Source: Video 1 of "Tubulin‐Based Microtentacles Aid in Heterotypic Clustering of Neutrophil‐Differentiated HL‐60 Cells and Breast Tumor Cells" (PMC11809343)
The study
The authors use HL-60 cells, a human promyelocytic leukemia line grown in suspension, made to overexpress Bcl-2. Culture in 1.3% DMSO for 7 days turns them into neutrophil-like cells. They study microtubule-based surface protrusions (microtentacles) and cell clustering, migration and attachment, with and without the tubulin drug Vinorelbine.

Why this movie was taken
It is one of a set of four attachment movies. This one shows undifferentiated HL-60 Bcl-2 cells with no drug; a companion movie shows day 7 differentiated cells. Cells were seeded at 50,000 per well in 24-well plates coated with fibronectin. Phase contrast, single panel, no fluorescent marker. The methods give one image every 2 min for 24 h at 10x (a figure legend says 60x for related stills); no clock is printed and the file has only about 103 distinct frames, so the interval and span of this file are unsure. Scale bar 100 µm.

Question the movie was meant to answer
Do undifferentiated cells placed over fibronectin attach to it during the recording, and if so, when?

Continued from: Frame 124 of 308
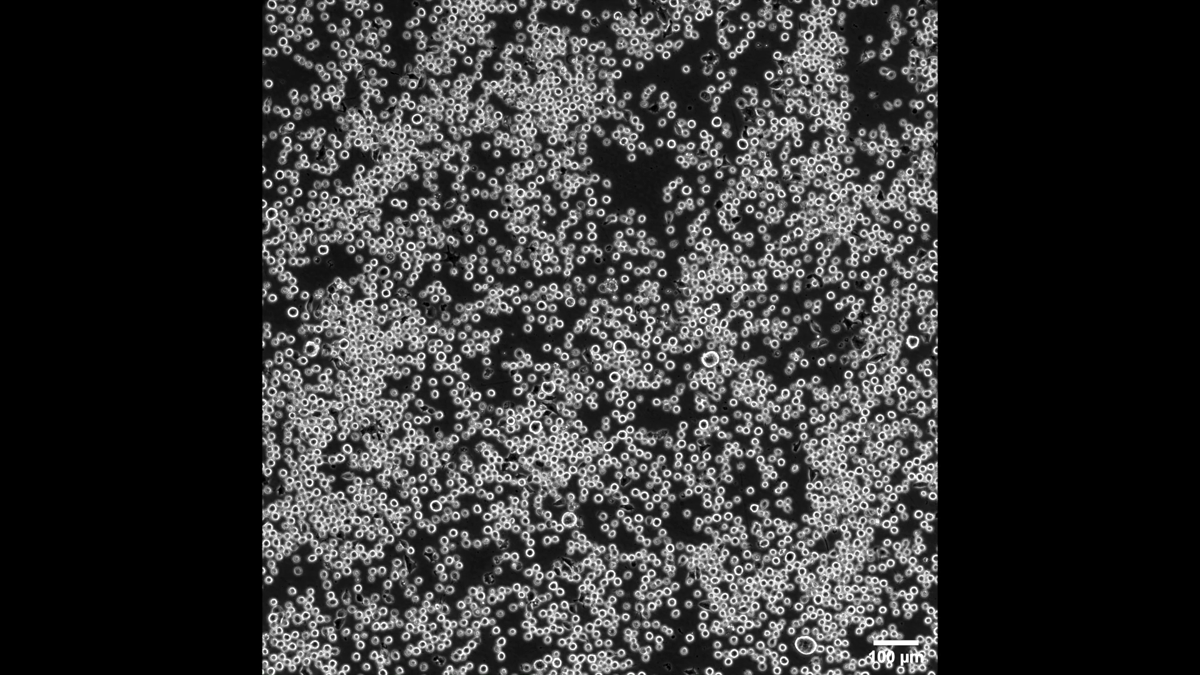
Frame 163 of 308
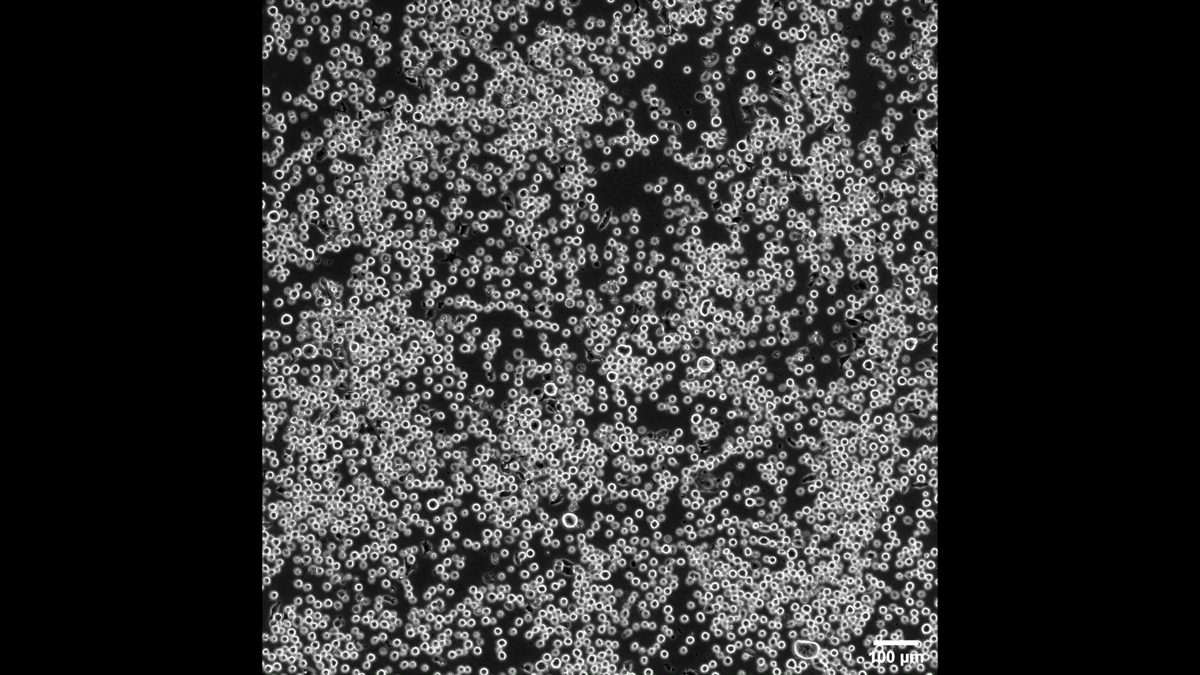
The undifferentiated cells' attached minority holds its ground, and the clearest event is a large cell completing its spreading. The large cell below and right of centre loses its last crescent of halo by about frame 150 and becomes a broad, flat, many-sided sheet about 60 µm across, more than twice its earlier width. Halo loss, outward growth and straight edges between points fit a lamella pulled taut between integrin contacts.

Elsewhere, the star-shaped cell left of centre keeps its site while its arms lengthen, shorten and change direction, and a second dark, cornered cell lies about 65 µm above it. The spindle-shaped cell at the edge of the upper clearing, present since earlier, darkens and lengthens late in the interval. Beside the gap far right, the dark angular cells have become longer, and several dim, flattened cells lie among round ones at upper right. Dark, halo-free profiles number about 75, no more than before. Why only some cells respond is a guess: integrin activation may vary, or a few may have spontaneously matured toward a myeloid, adherent state.

Most cells stay round, haloed and free to regroup. The lobed large cell's parts have merged into one kidney-shaped body, and the very large one at lower right has become broader and more angular, through spreading, crowding or damage.

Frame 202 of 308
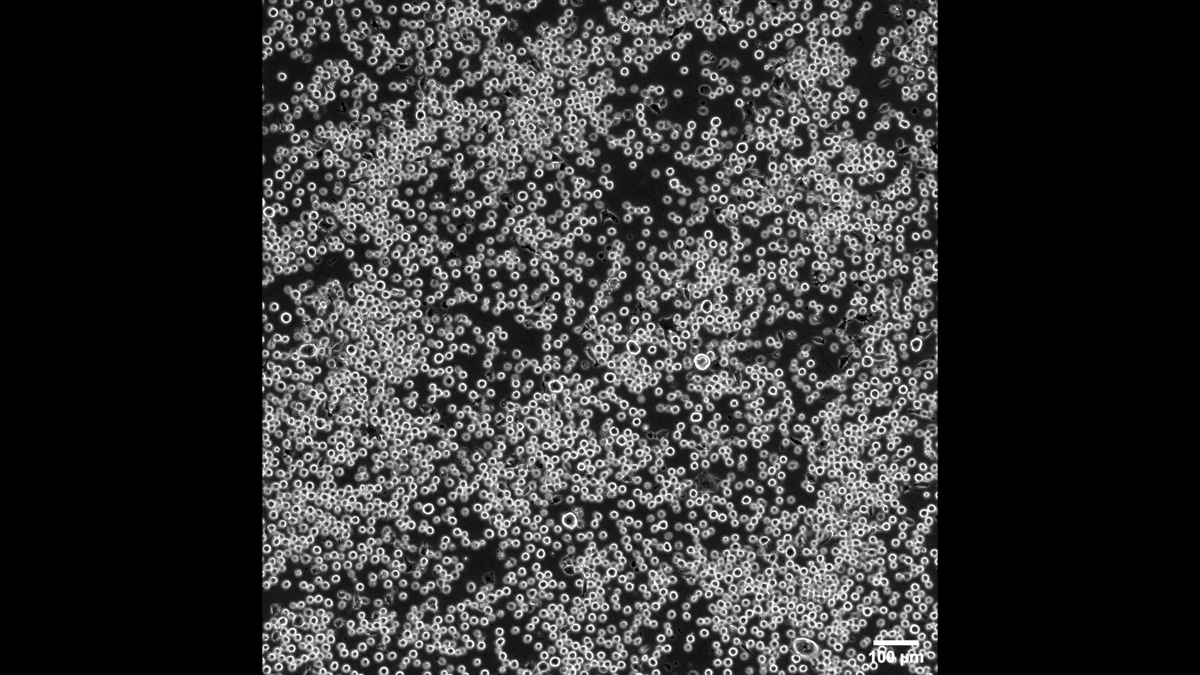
The attached minority has stopped growing clearly, but its undifferentiated cells renew their grip on fibronectin rather than simply stick. Dark, halo-free profiles stay at about 70–75. The spindle-shaped cell at the edge of the upper clearing has broadened into a dark, branched form by mid-interval and stays close to its site. The branched cell up and left of the very large cell right of centre, already spread, widens and sends out new arms among shifting round neighbours. Around the far-right gap, several dark cells hold their places while extending and changing corners, and the broad, many-sided cell below and right of centre remains flat. Remodelling in place favours living cells, with actomyosin pulling on integrin contacts that probably turn over; directed crawling is not evident.

Most cells remain round and haloed, and their redistribution has partly filled the upper clearing, so anchorage is still selective. The kidney-shaped large cell above the very large one has become nearly round. That argues against death, and fits blebs withdrawn or a failed division whose parts rejoined. The large cell at lower right, with a pale thin skirt in mid-interval, is again a smoother oval, so it has not spread stably.

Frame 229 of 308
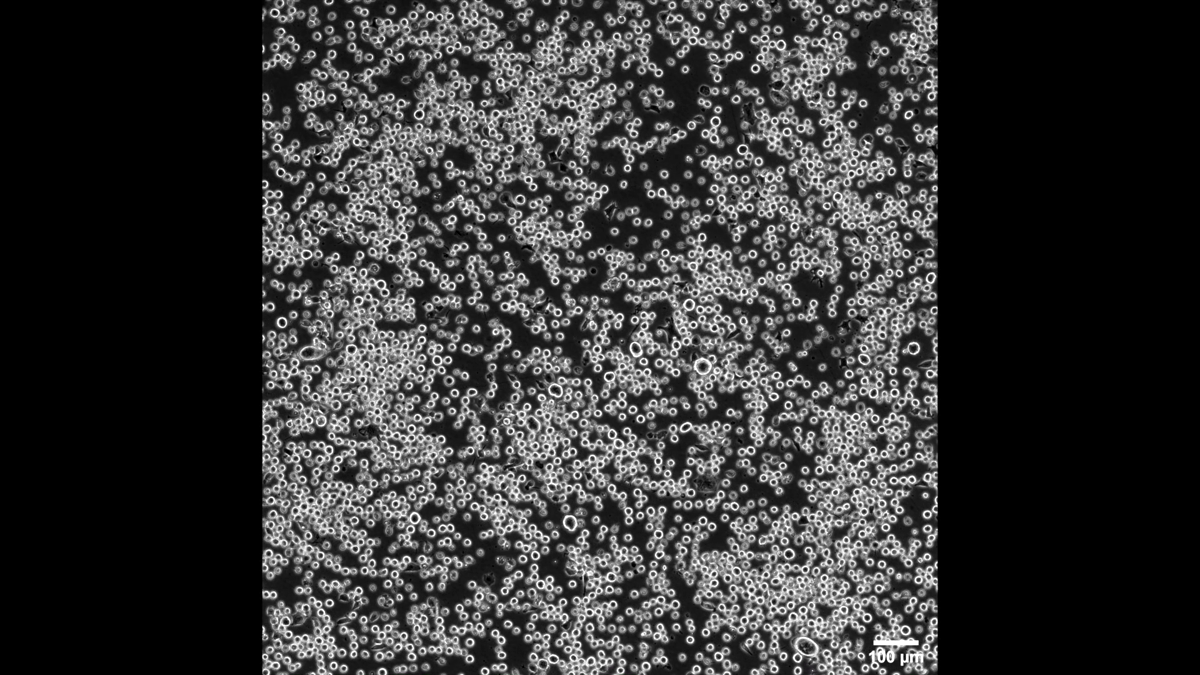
Anchorage remains a minority behaviour with little net gain, and the undifferentiated cells already attached keep reworking their hold on the fibronectin. Dark, halo-free profiles number about 65–70, no more than before. The branched cell above and to the left of the very large cell right of centre stretches into a tall, narrow body by mid-interval, then branches again, without leaving its site. At the edge of the upper clearing, the other branched cell also stays close to its place while its outline becomes more compact. Probably actomyosin shortens some arms while integrin contacts release and re-form elsewhere.

Up and left of that clearing, small dark cells broaden into a cornered group by mid-interval and persist. A thin, dark cell now lies below and right of centre, and another elongated one toward the upper right. Many of these cells are several times longer than round ones, which favours true spreading over shrinkage of dying cells. Macrophage-like maturation is possible, but no marker tests it.

Most cells remain round, haloed and mobile, regrouping into chains and partly filling the bare band at left.

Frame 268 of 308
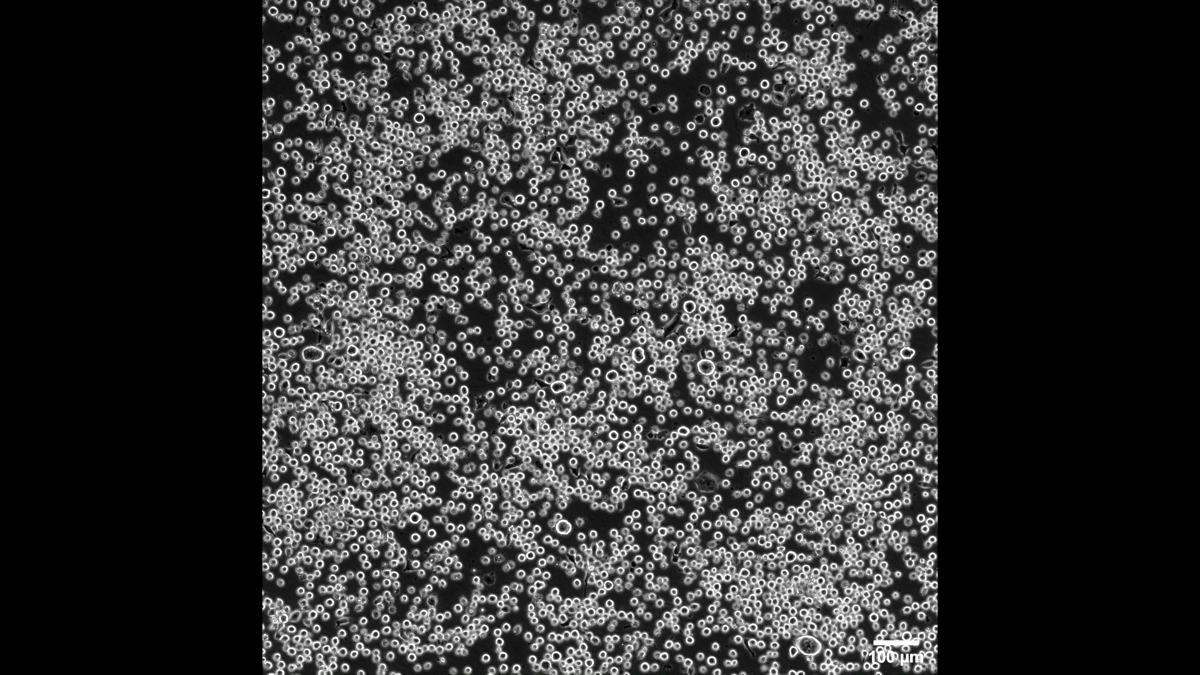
Attachment in these undifferentiated cells proves reversible, while most of the population remains loose. The branched cell above and to the left of the very large cell right of centre draws in its arms and almost disappears as a spread cell at about frames 247–250, then stretches out again into a long, narrow body near the same site. Releasing and regaining the matrix fits actomyosin contraction with integrin contacts being remade, and argues against collapse in death.

The branched cell at the edge of the upper clearing has narrowed and edged up and to the right, by about half its length. The cornered group up and left of that clearing holds its place, as does the thin, dark cell below and right of centre.

One bright oval cell below the very large cell pivots through a wide angle, then swings back, shifting only a few micrometres while round neighbours rearrange. This fits a small tether without spreading, though being caught on nearby remnants could do the same.

Several large cells become irregular or granular, and the very large one has a thinner halo; its earlier dimming reversed, so this is not clear spreading. Round cells regroup, opening a gap below the centre.

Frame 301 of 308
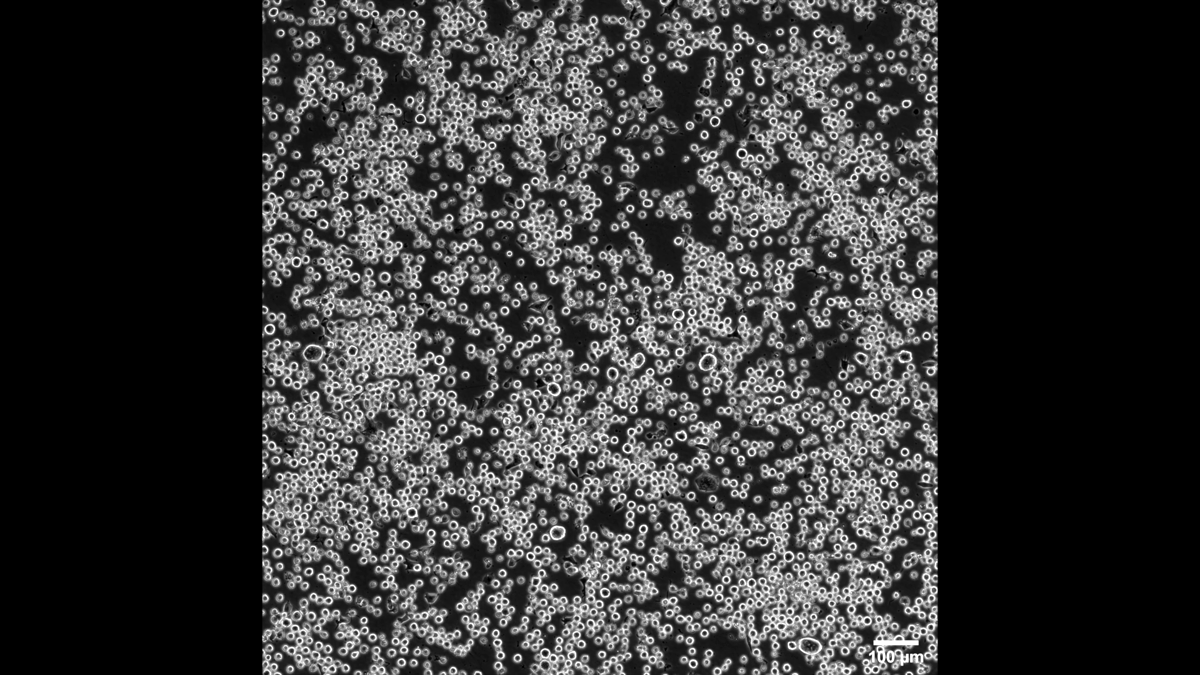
By the end of the recording, attachment to fibronectin is still confined to a minority of these undifferentiated cells, and some of them can move or let go. At the upper clearing, the cell followed there since it was a spindle stays elongated and edges about 40 µm further up and to the right, while turning and changing outline as round neighbours drift off. Slow crawling is the likeliest reading, with contacts remade in front and released behind. By contrast, the branched cell up and left of the very large cell shrinks to a small, dim body by about frame 280 and no longer looks spread; it may have detached or be dying.

Near the top of the clearing, stretched, flattened cells lie beside an older dark one. The triangular cell up and left of the clearing becomes broader and paler, and the branched cell left of centre holds its place. Losses and gains roughly balance, with dark, halo-free profiles at about 75–85.

Most cells remain round and haloed: they empty much of the upper clearing and pack into a new island to its left by mid-interval. The very large cell right of centre regains a strong halo, so its thinning was again temporary. Whether the attached cells had spontaneously matured remains untested.

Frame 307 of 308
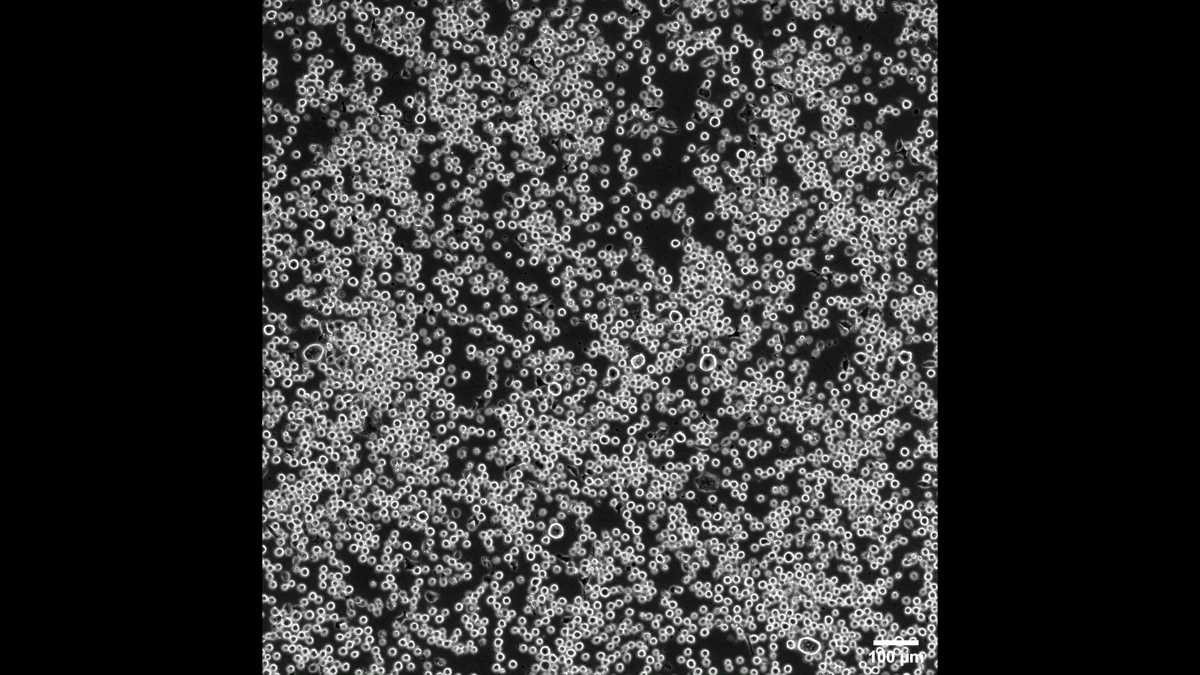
In this last short interval the undifferentiated cells stay split between a fixed minority and a loose majority. The dark, pointed cell up and right of the very large cell keeps its site while its outline narrows and then becomes cornered again. That supports living anchorage, probably actomyosin pulling on integrin contacts with fibronectin, though no marker shows either.

Round, haloed cells keep sliding and swapping neighbours around it: several line up in a short diagonal chain to the lower right, and the matrix around the broad, granular cell below stays sparsely covered. That broad cell reached this shape by losing its halo and widening gradually, and it keeps straight edges between corners, so it is most likely a truly spread large cell rather than a degenerating one.

No new wave of spreading appears. The first cell was already flattened by about frames 4–7, others joined singly, and the number rose mainly between frames 40 and 110 before levelling off; most cells never visibly spread. Weak tethering of round cells cannot be excluded without a wash or detachment test.

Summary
These undifferentiated HL-60 cells behaved mainly as a loose suspension resting on fibronectin, with a small attached minority. Frame numbers are the only reliable clock. At first, late cells settled and the round, haloed cells drifted together up and to the left, about 10 µm between new images, over a fixed substrate. The shared drift faded to almost nothing by about frame 61, as expected of dying flow in the medium. The cells gathered into islands and chains that kept breaking and re-forming, which suggests weak, exchangeable contacts.

Against this background, single cells lost their halo and became dark, cornered or branched. One left of centre was flattened by frames 4–7 and a few more by frames 22–34. Dark, halo-free profiles, which include some debris, numbered about 10 at frames 13–31, about 45 at frame 73 and about 75–80 at frames 109–124, then levelled off. Attached cells reworked their arms in place; one edged about 60 µm between frames 229 and 299, and another retracted, spread again and finally lost its spread form. This fits integrin contacts, coupled to actomyosin, that turn over, although no marker shows these molecules. Some dark profiles may be dying cells, despite Bcl-2.

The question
Largely answered by shape. A minority of undifferentiated cells attaches and spreads; most never visibly do. Onset is by frames 4–7 for the first cell, with recruitment mainly between frames 40 and 110, cell by cell, and little net gain afterwards. In the companion movie of day 7 differentiated cells, some cells are elongated by frame 1, and similar dark profiles, counted the same way, reach about 60 by frame 7 and about 250 by frame 64 in a sparser field. Differentiated cells therefore spread earlier and in far larger numbers, in one field each. The real time cannot be given because the frame interval is uncertain. Without a wash or adhesion marker, weakly tethered round cells cannot be excluded.

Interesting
1. Only some cells spread, and they do so at different times. They may vary in integrin activation or have spontaneously matured. I am fairly confident of the heterogeneity, not its cause. Live imaging with CD11b and active-β1 antibodies, viability dye and integrin blockade, followed by a wash, would test this.

2. Large cells can spread too. One below and right of centre, round and about 27 µm across, grew a faint fringe by frames 85–91, lost its halo by about frame 150 and stayed a many-sided sheet about 60 µm across to the end. It is the same cell, followed continuously, and spreading is more likely than degeneration. Another large cell split into several lobes from about frame 97, then rejoined and was round by frame 181, perhaps a failed division of a polyploid cell; this is a guess. DNA staining, a death dye and interference reflection imaging would help.

3. The field becomes more crowded: cells cover about 49% of it at frame 1 and 60% by frame 200, with roughly a fifth more round cells than at frame 55, then a plateau. Division, late settling or inflow could explain this; I followed no divisions. There is no doubling. Nuclear labelling with tracking, and a division-blocked control, would separate these.

